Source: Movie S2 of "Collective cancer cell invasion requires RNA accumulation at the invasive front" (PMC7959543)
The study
The authors grow multicellular spheroids of the human breast cancer cell line MDA-MB-231 in three-dimensional matrices, to study the distribution and role of certain messenger RNAs (such as RAB13 and NET1) in tumour cells in 3D rather than on flat surfaces.

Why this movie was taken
It is part of the basic description of the culture system. A spheroid of unmodified parental cells was embedded in Matrigel, kept in medium with regular serum (10% FBS) for about 5 h, then switched to low serum (0.1% FBS). Imaging began about 30 min after the switch. A companion movie shows a spheroid kept in regular serum. This is a single brightfield panel with no fluorescent marker; grey levels show only optical contrast. The methods give a 10× objective at 37 °C for overnight brightfield movies. The printed clock is in hours:minutes and runs from 00:00 to 22:00 over 111 frames, so about 12 min per frame. No scale bar is visible in the frames seen. The paper does not identify the other objects around the spheroid.

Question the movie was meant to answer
How do the spheroid and its cells behave over time in Matrigel after the switch to low serum?

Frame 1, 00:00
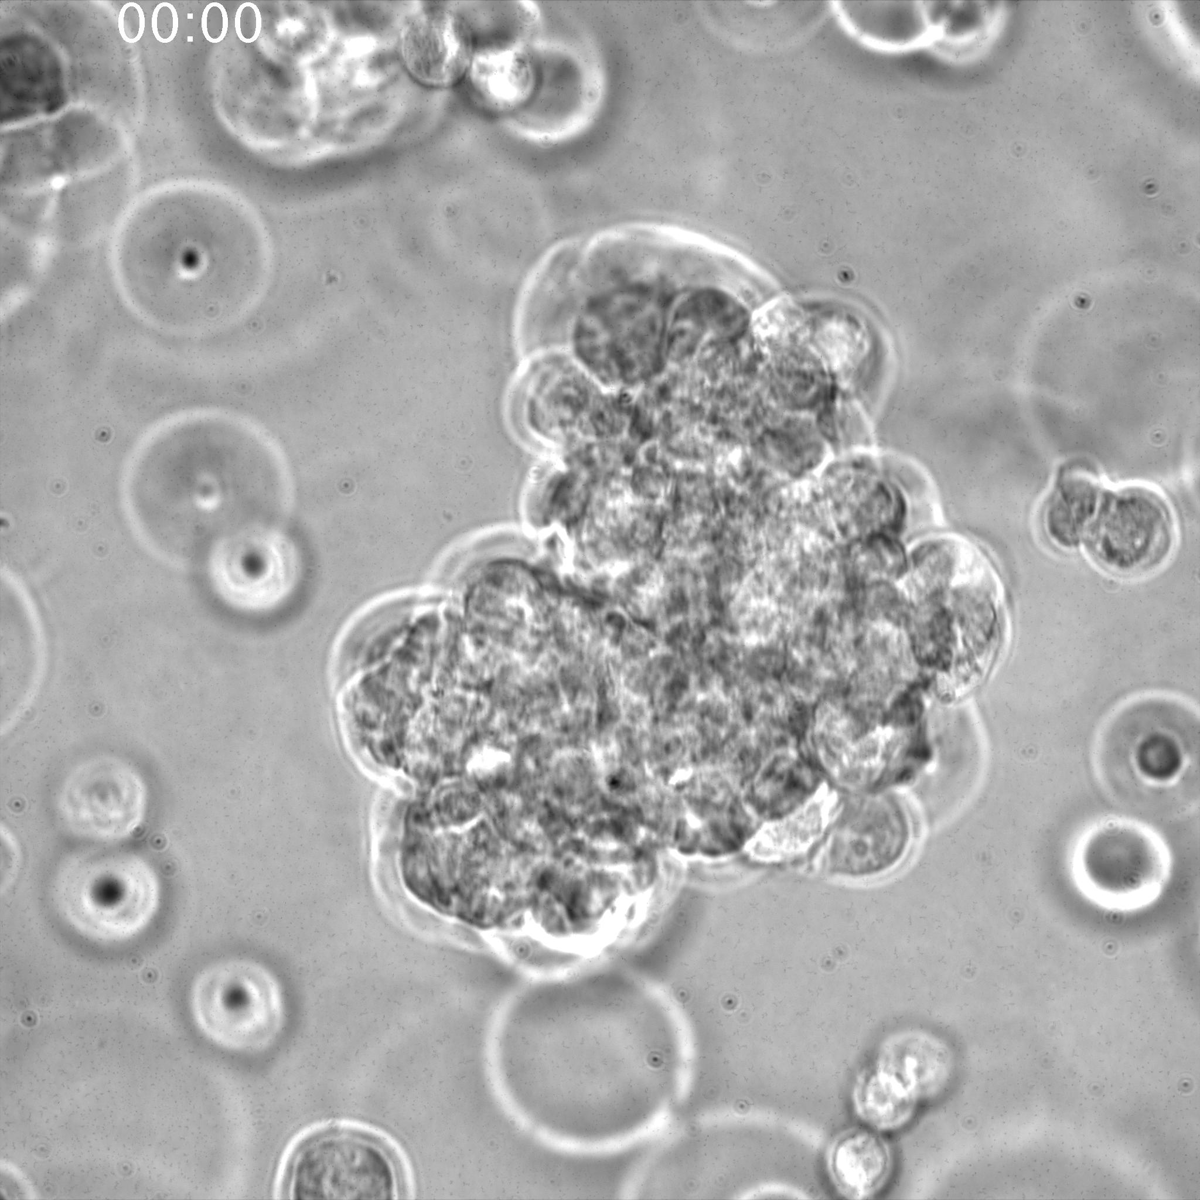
The system is a cluster of MDA-MB-231 cells, a mesenchymal-like breast cancer line, embedded in Matrigel, a gel rich in laminin and collagen IV. Standard cultures of this line largely silence E-cadherin by promoter methylation (PMC2907333), yet in this spheroid system invasion is reported to depend on E-cadherin (PMC10411857), so the cells are probably held together by more than passive packing. The lumpy, lobed outline shows only that individual cells still bulge at the rim. To leave the cluster, a surface cell would have to grip the matrix through integrins, push out actin-driven protrusions, and pull, squeeze or digest its way forward. In related work, RAB13 and NET1 mRNAs gather at the front of leader cells but not followers (PMC10411857), so whether and how these cells protrude in 3D matters to the study. Serum supplies growth factors and lipids such as LPA; in this system, withdrawing it is used to switch invasion on (PMC10411857).

About 30 minutes after the switch, the spheroid is compact and not visibly invading: its edge cells are rounded, and no elongated strands enter the gel. The pale, smooth domes on the rim could be swollen cells, large blebs or cells out of focus. The round bodies nearby are probably single cells and small clusters at other depths, though the paper does not identify them.

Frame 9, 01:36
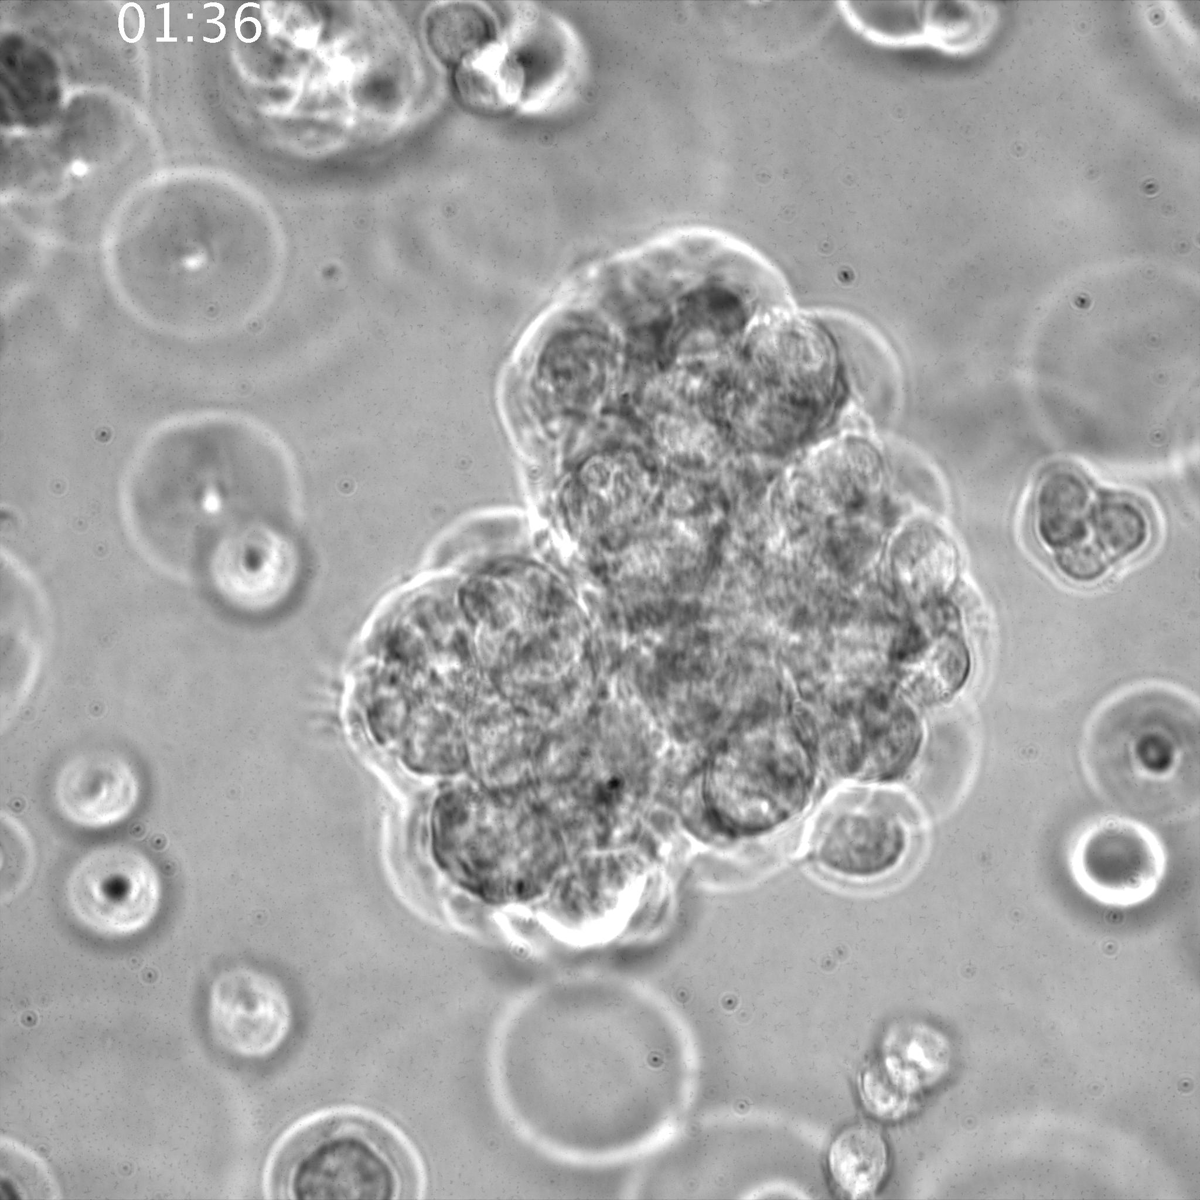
The spheroid's cells are rearranging and making their first contacts with the gel, but none has left the cluster. In the upper lobe, a cell that bulged from the side is drawn into a smoother common outline, and darker cell bodies come to fill the pale dome at its tip. Rounded cells also become distinct within the mass, while its overall size barely changes. Cells probably slide past one another under actomyosin tension. Part of the change is optical, because position and sharpness jump once between 00:48 and 01:00. The companion spheroid in regular serum also reshapes itself, so this shuffling is not a response to low serum.

On the flank of the side lobe, fine hair-like spikes now reach a short way into the Matrigel, faint by about one hour and clearer now. They are probably filopodia-like actin protrusions, though retraction fibres or strained matrix could look similar. The nearby doublet now shows three bodies, through division or a hidden cell coming into view.

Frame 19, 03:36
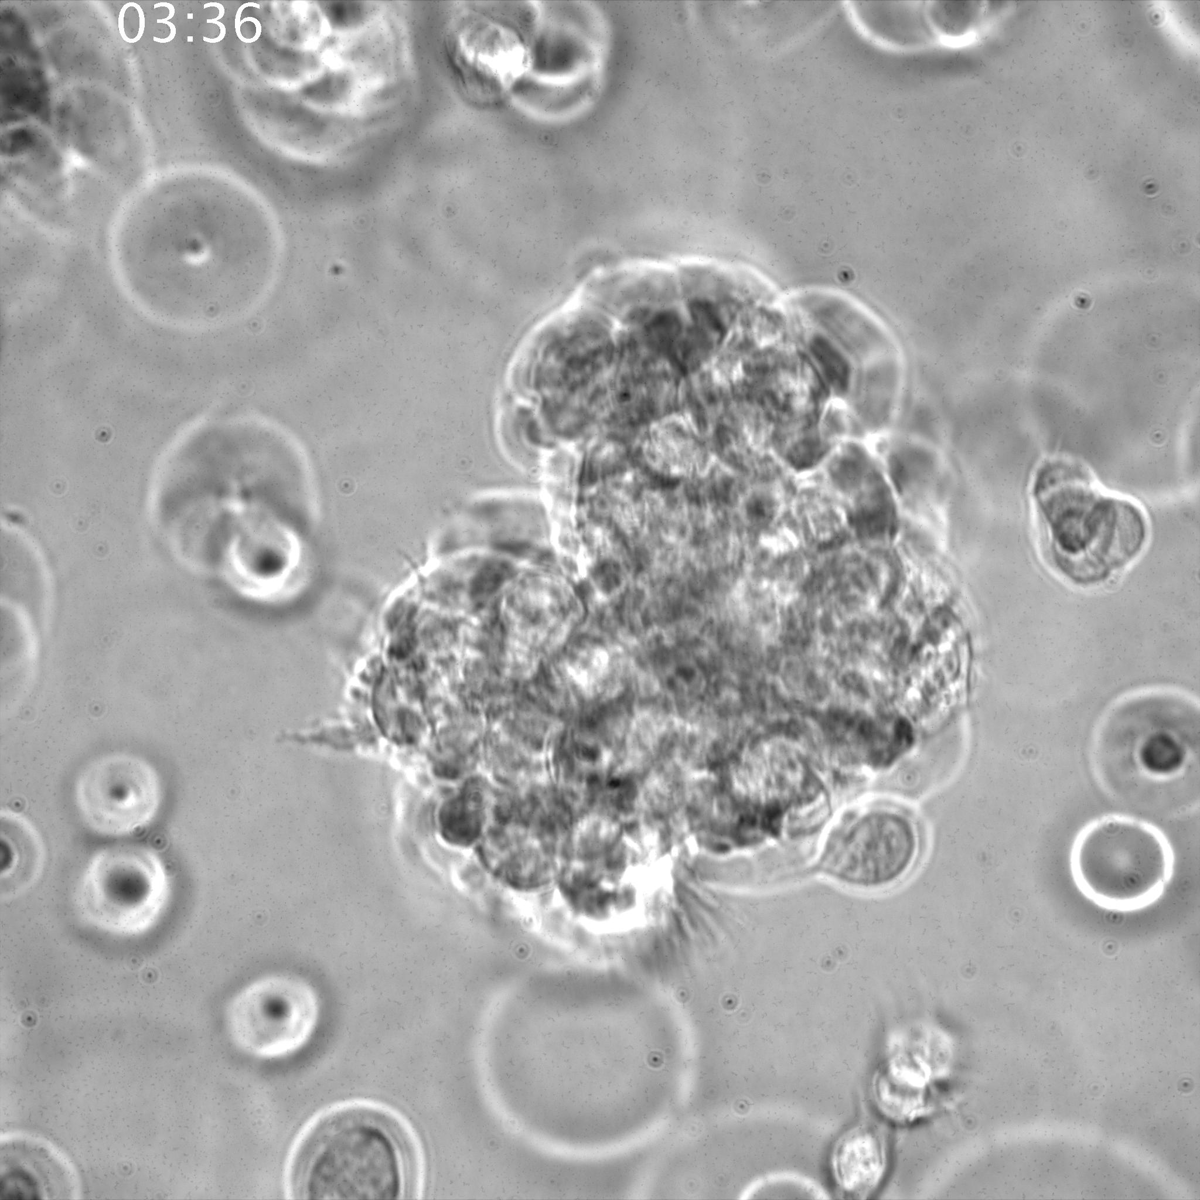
The spheroid's cells now protrude into the Matrigel in earnest, while the cell bodies stay behind in the cluster. On the side lobe, one of the short spikes thickens from about 02:12 and by 03:00 has become a tapered process, its tip well into the gel. A second site opens at the lower edge, where a fan of fine hairs appears around 02:36 and lengthens. Both reach beyond the earlier cell edge, which argues against retraction fibres. Actin-driven protrusions gripping laminin through integrins are likely, though some hairs may be matrix pulled into lines by contractile cells. The small neighbouring cluster grows spikes too, so protruding does not require a large spheroid.

Meanwhile, cells keep rearranging: the upper lobe's tip draws in slightly and the boundary between the side lobe and the main mass blurs, consistent with compaction under actomyosin tension. The companion spheroid in regular serum shows no such processes around the same time, so the low-serum medium probably favours protrusion rather than merely permitting it. No cell body has followed a process out.

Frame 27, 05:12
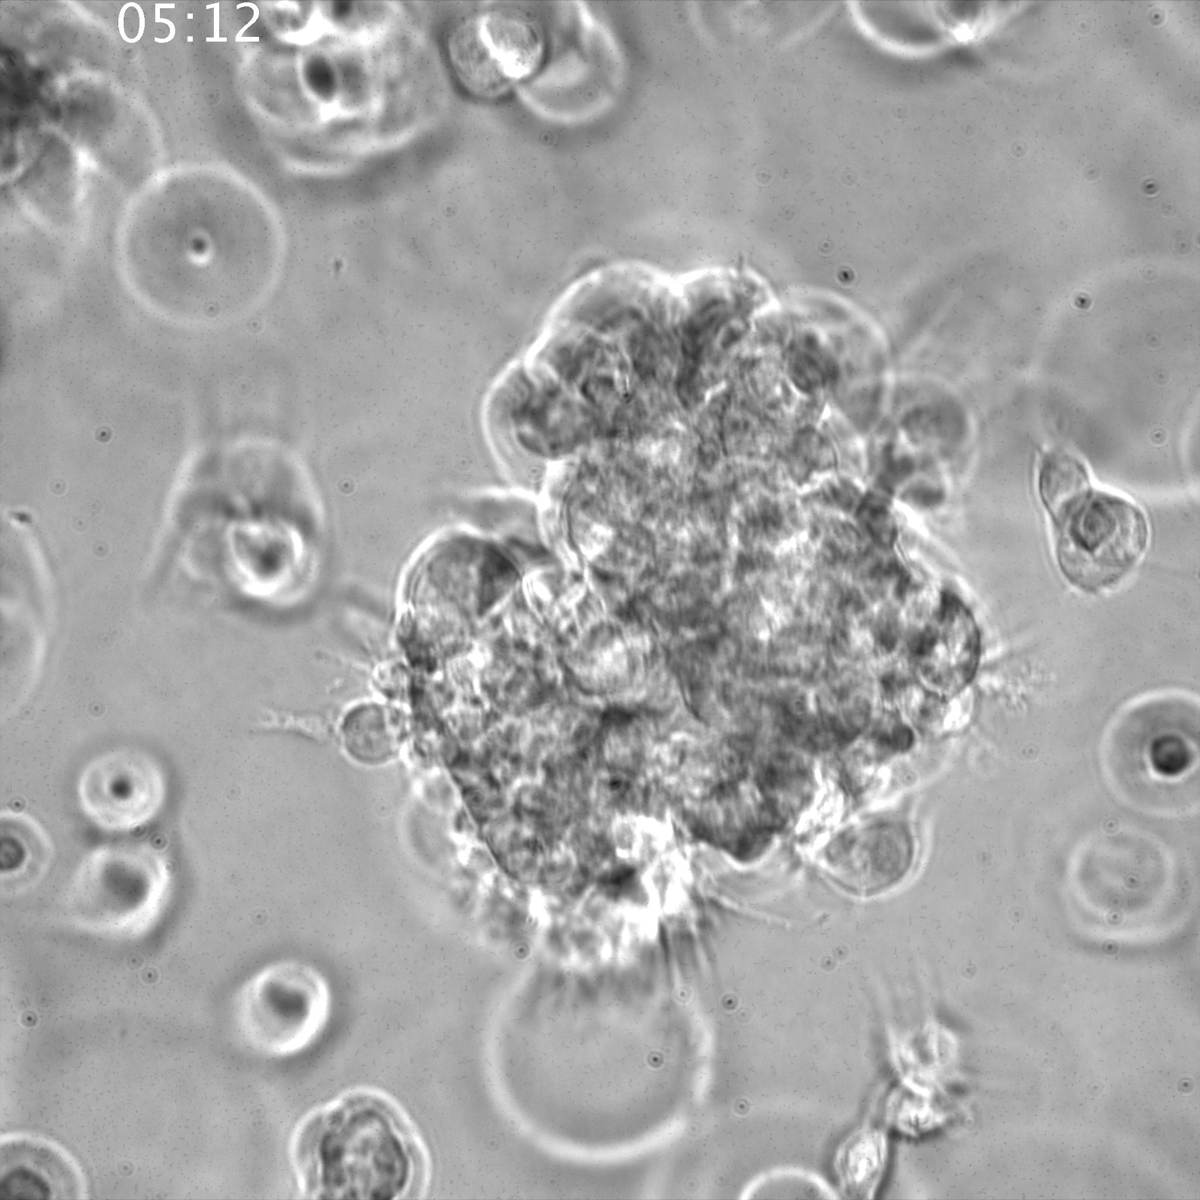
The side lobe now seems to be sending its first cell body out behind a protrusion. From about 04:12 a rounded body bulges at the base of the tapered process, and by 05:12 it stands clear of the lobe's outline, still touching it, while the tip has advanced only slightly. That order fits a cell that anchors its front in laminin through integrins, then hauls its bulky body and nucleus forward by actomyosin contraction. A large bleb, or a cell coming into focus, could look similar.

Protrusion is also spreading around the spheroid. The opposite flank, smooth at 03:36, grows spikes from about 04:24, with a frayed, branched tip by 05:12, and the fan at the lower edge broadens. Several separate neighbours become pointed or send out long processes too, so the protrusive programme is probably cell-autonomous, switching on as cells engage the gel. Within the mass, cells keep shifting, and the upper lobe's smooth cap breaks into separate bulges, so tightening there is not steady.

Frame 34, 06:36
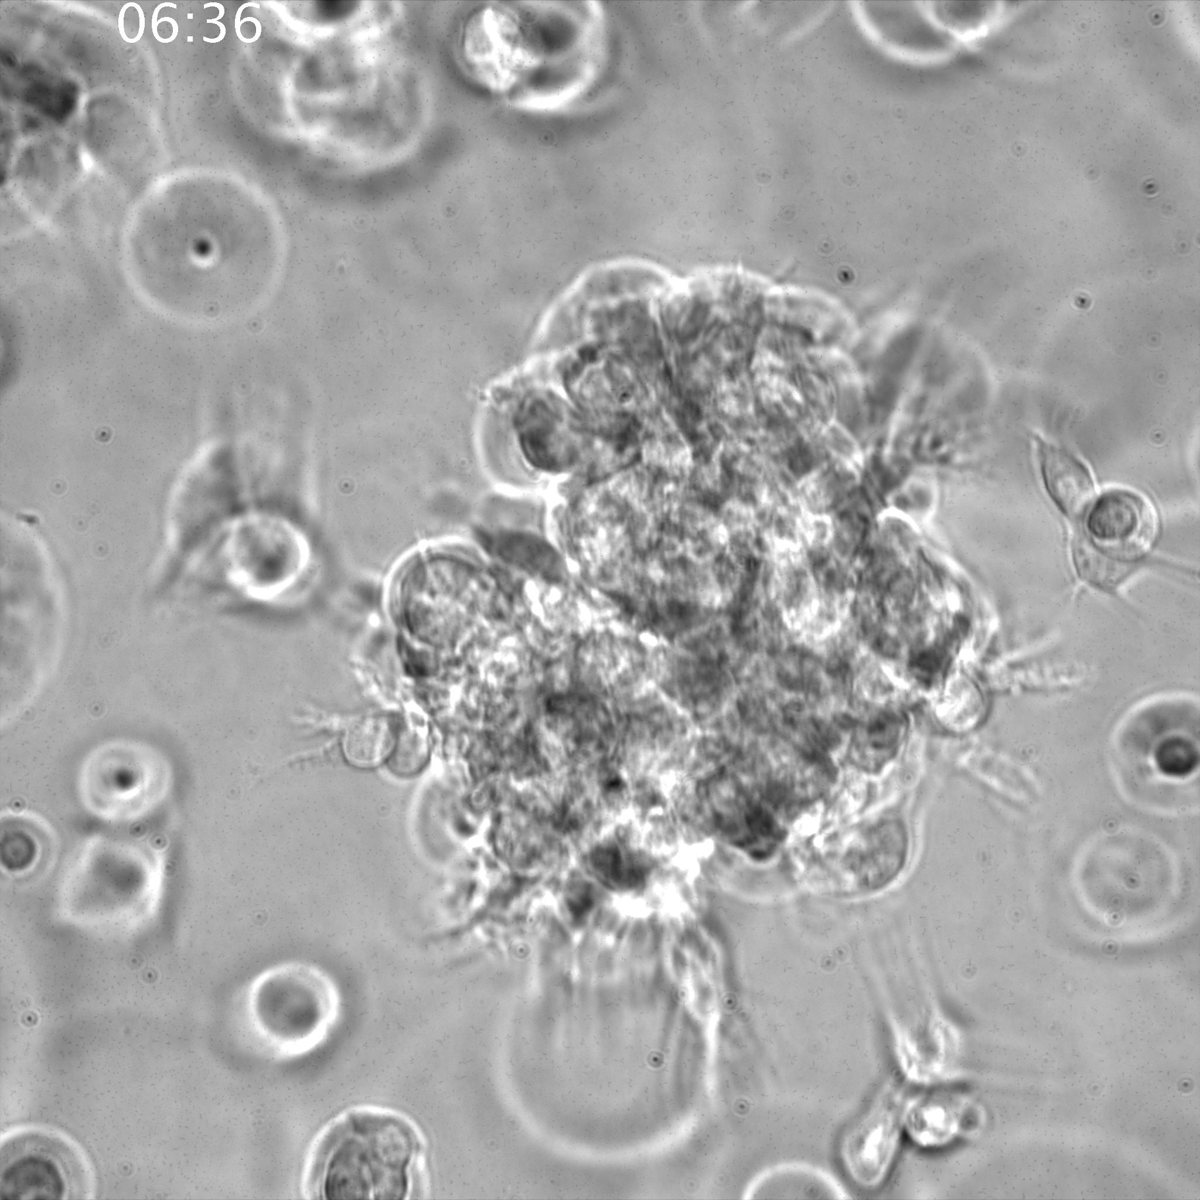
The spheroid is now protruding on several sides, but gripping the matrix does not guarantee escape. On the side lobe, the process first swells at its base, and by 05:48 this swelling is a second rounded body ahead of the one that stood out at 05:12. A second, fainter front has meanwhile grown below the original one from about 05:24. The lower front collapses briefly around 06:24 and regrows by 06:36, while the original shortens and both bodies sit back against the lobe. The cell or pair of cells is therefore testing two directions, and tension probably pulled the bulk back when neither adhesion held. This weakens my reading of the first body as a departing cell.

The opposite flank repeats the order of protrusion first and body second: its frayed processes lengthen, and a rounded body bulges at their base. At the lower edge, part of the fan has become a thick, granular strand, suggesting that cytoplasm, perhaps a whole cell, is following the hairs outward. Another spiky fan opens beside the upper lobe. The separate doublet also extends a long, thin process, so single cells remain motile in low serum. No cell has visibly detached from the spheroid.

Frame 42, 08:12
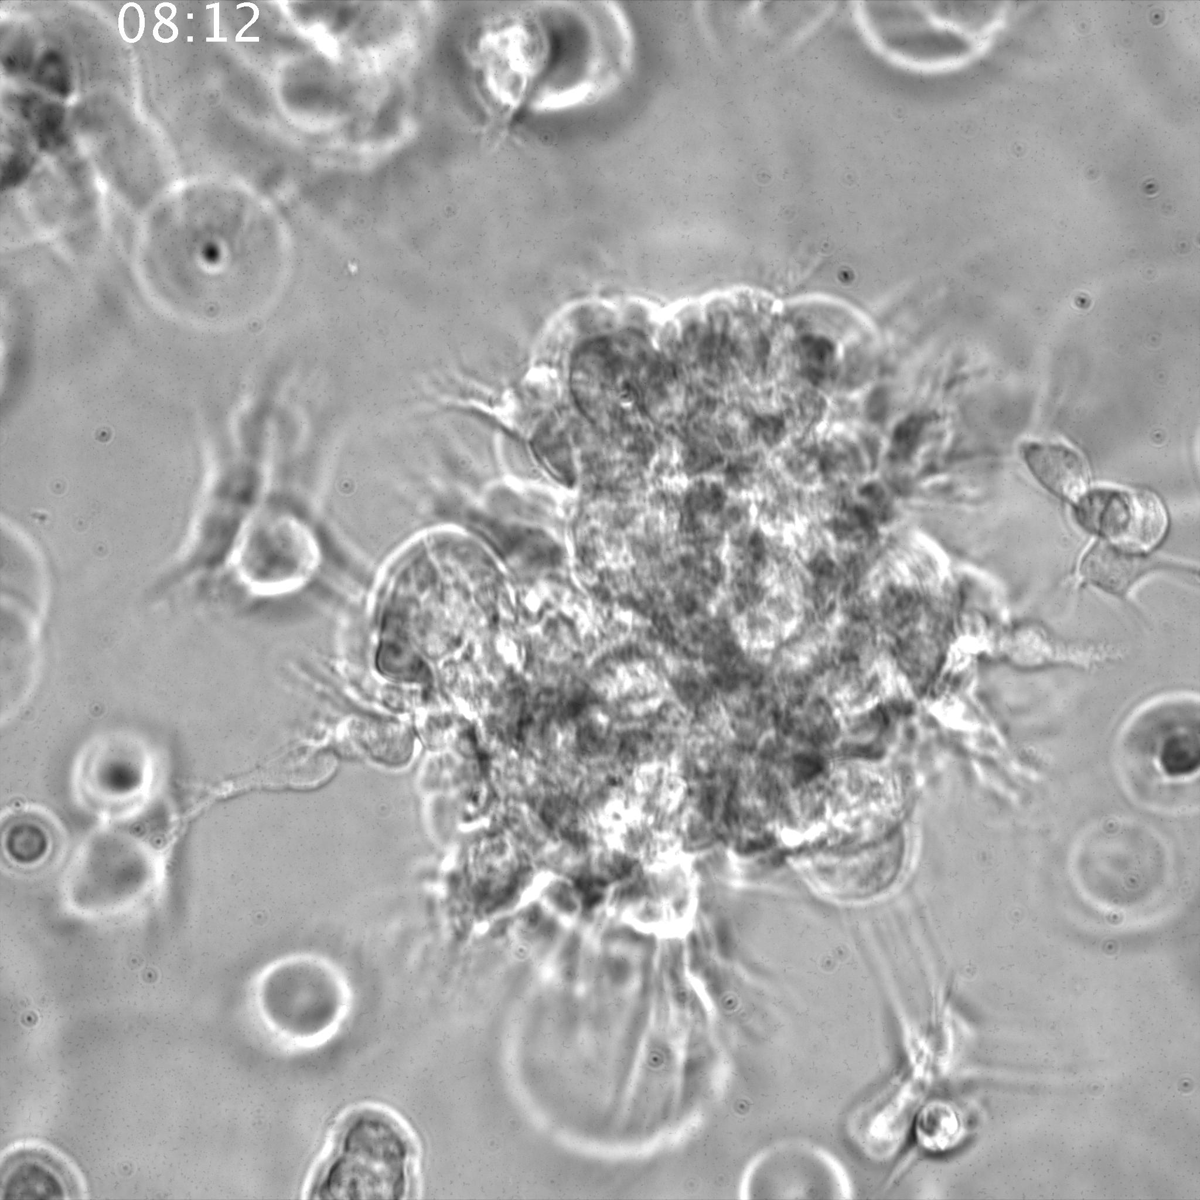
The side lobe's front is committing to one of its two directions, this time bringing cytoplasm with it. The lower front lengthens quickly from 06:48 while the original upper one dwindles to a short fringe, and by about 08:00 the thin lower tip reaches the neighbouring pair of cells. Behind the tip, the once-rounded body has stretched and a swelling sits partway along the process, probably cell contents being pulled forward by actomyosin. Losing one front while another advances fits competition between adhesions within the same leader. Contact with the neighbours may be chance or only overlap in depth.

The opposite flank's rounded body likewise gives way to a swelling inside its process, whose tip advances. The upper lobe sprouts a new spiky process from about 07:12 while its tip draws inward, so outward protrusion and inward tension coexist. At the lower edge, the granular strand loses its bulk and long, straight hairs remain, which weakens my idea of a cell following there. No cell has clearly detached.

